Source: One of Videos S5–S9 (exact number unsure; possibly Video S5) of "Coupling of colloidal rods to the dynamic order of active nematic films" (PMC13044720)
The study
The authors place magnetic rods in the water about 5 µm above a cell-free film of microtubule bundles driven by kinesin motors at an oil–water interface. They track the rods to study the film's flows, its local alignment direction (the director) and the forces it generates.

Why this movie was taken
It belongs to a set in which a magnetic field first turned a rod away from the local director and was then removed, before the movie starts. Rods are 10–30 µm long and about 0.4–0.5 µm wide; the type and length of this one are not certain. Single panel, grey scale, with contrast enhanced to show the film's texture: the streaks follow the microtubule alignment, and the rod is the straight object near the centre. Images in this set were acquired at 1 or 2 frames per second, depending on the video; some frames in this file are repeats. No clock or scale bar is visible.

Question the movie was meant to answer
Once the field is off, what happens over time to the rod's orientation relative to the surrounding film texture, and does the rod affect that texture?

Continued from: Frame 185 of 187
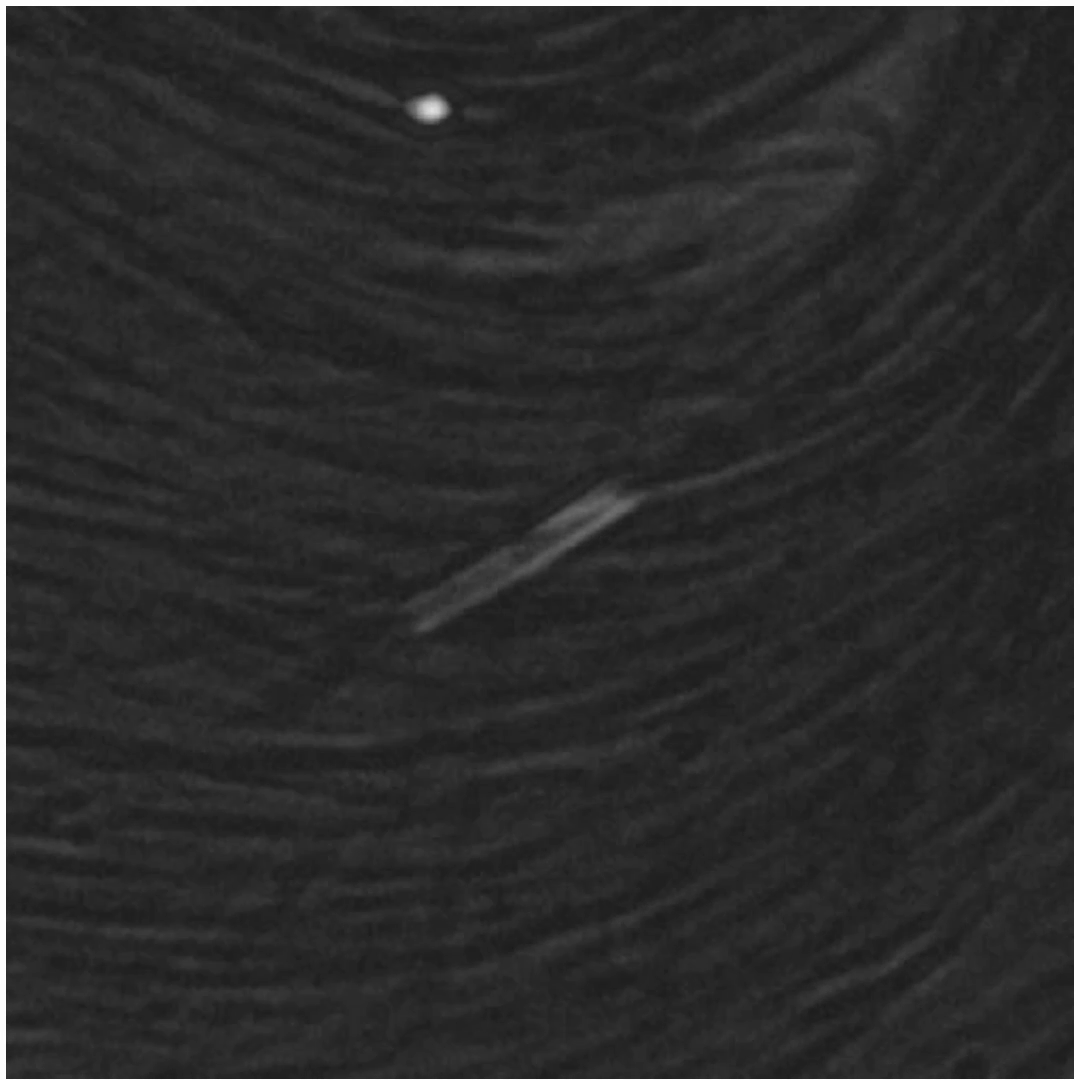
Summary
Kinesin motors drive the microtubule film, probably by sliding bundles apart lengthwise, while the passive rod feels the film through the intervening water. From frame 1 to 147 the rod turned about 52° around a nearly fixed centre, then added about 2° and nearly stalled. Its angle to the bundles on the upward-curving side fell from nearly 70° to about 15° at frame 147 and 12–13° at frame 185. The acquisition rate is unknown, but repeats are regular (about two new images per three frames), so relative pace is reliable: about 0.4° per image early, 0.7° around frames 55–95. That quickening is largely the film's doing. Bundles steepened against the rod's turn until about frame 48, when the flatter side reversed its drift; afterwards the film turned with the rod. Relative to the surrounding bundles, the gap closed at about 0.6° per image up to frame 76 and at about 0.3–0.4° from there to frame 130, rose briefly before frame 142, then fell to almost nothing. Throughout, bundles converged on the rod from both flanks, showing the film stretching along its alignment. The overall bend deepened, and a distant arch, present by frame 55, sharpened into a fold.

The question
With the field reported off, the rod clearly relaxes toward the microtubule alignment (frames 1, 95, 130 and 147), but incompletely: 12–13° remains to bundles at its upper tip at frame 185, and nearly 30° to those on the flatter side. Two sibling movies show rods finishing nearly along the streaks, so the offset here probably reflects this film's bend and changing flow. Whether the rod affects the texture is not settled, but an effect at the upper tip is likely: up to about frame 110 the kink there kept up with the moving tip while the film on either side drifted away, unlike a bend carried by the film. The lower line is ambiguous because tip and film moved the same way there. An optical shadow of the rod remains possible, and there is no view before the magnetic turn.

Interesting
First, the measured film motion seems too weak to turn the rod alone. Bundles narrow by only 0.2–0.5% per image, and with film rotation this predicts 0.1–0.3° per image against 0.4–0.7° seen. A closing rate that falls with the remaining angle until frame 130 would suit an elastic torque. I have moderate confidence, since sliding along bundles is hard to see in the texture; tracer particles at rod and film height could test it.

Second, the stall (frames 147–185) coincides with the film rotating against the rod and, after frame 165, with outflow on the flatter side nearly ceasing. The stall is fairly certain and this cause plausible; flow mapping with different rod lengths could test it.

Third, the rod's angle wobbles by only about 0.3° per image, while a free rod of 10–30 µm in water should wobble by more than 1° (my estimate). It may feel extra drag or restraint from the film or the crowded solution. Confidence is moderate because rod length is unknown; repeating over a motor-free film and over bare oil could distinguish these.

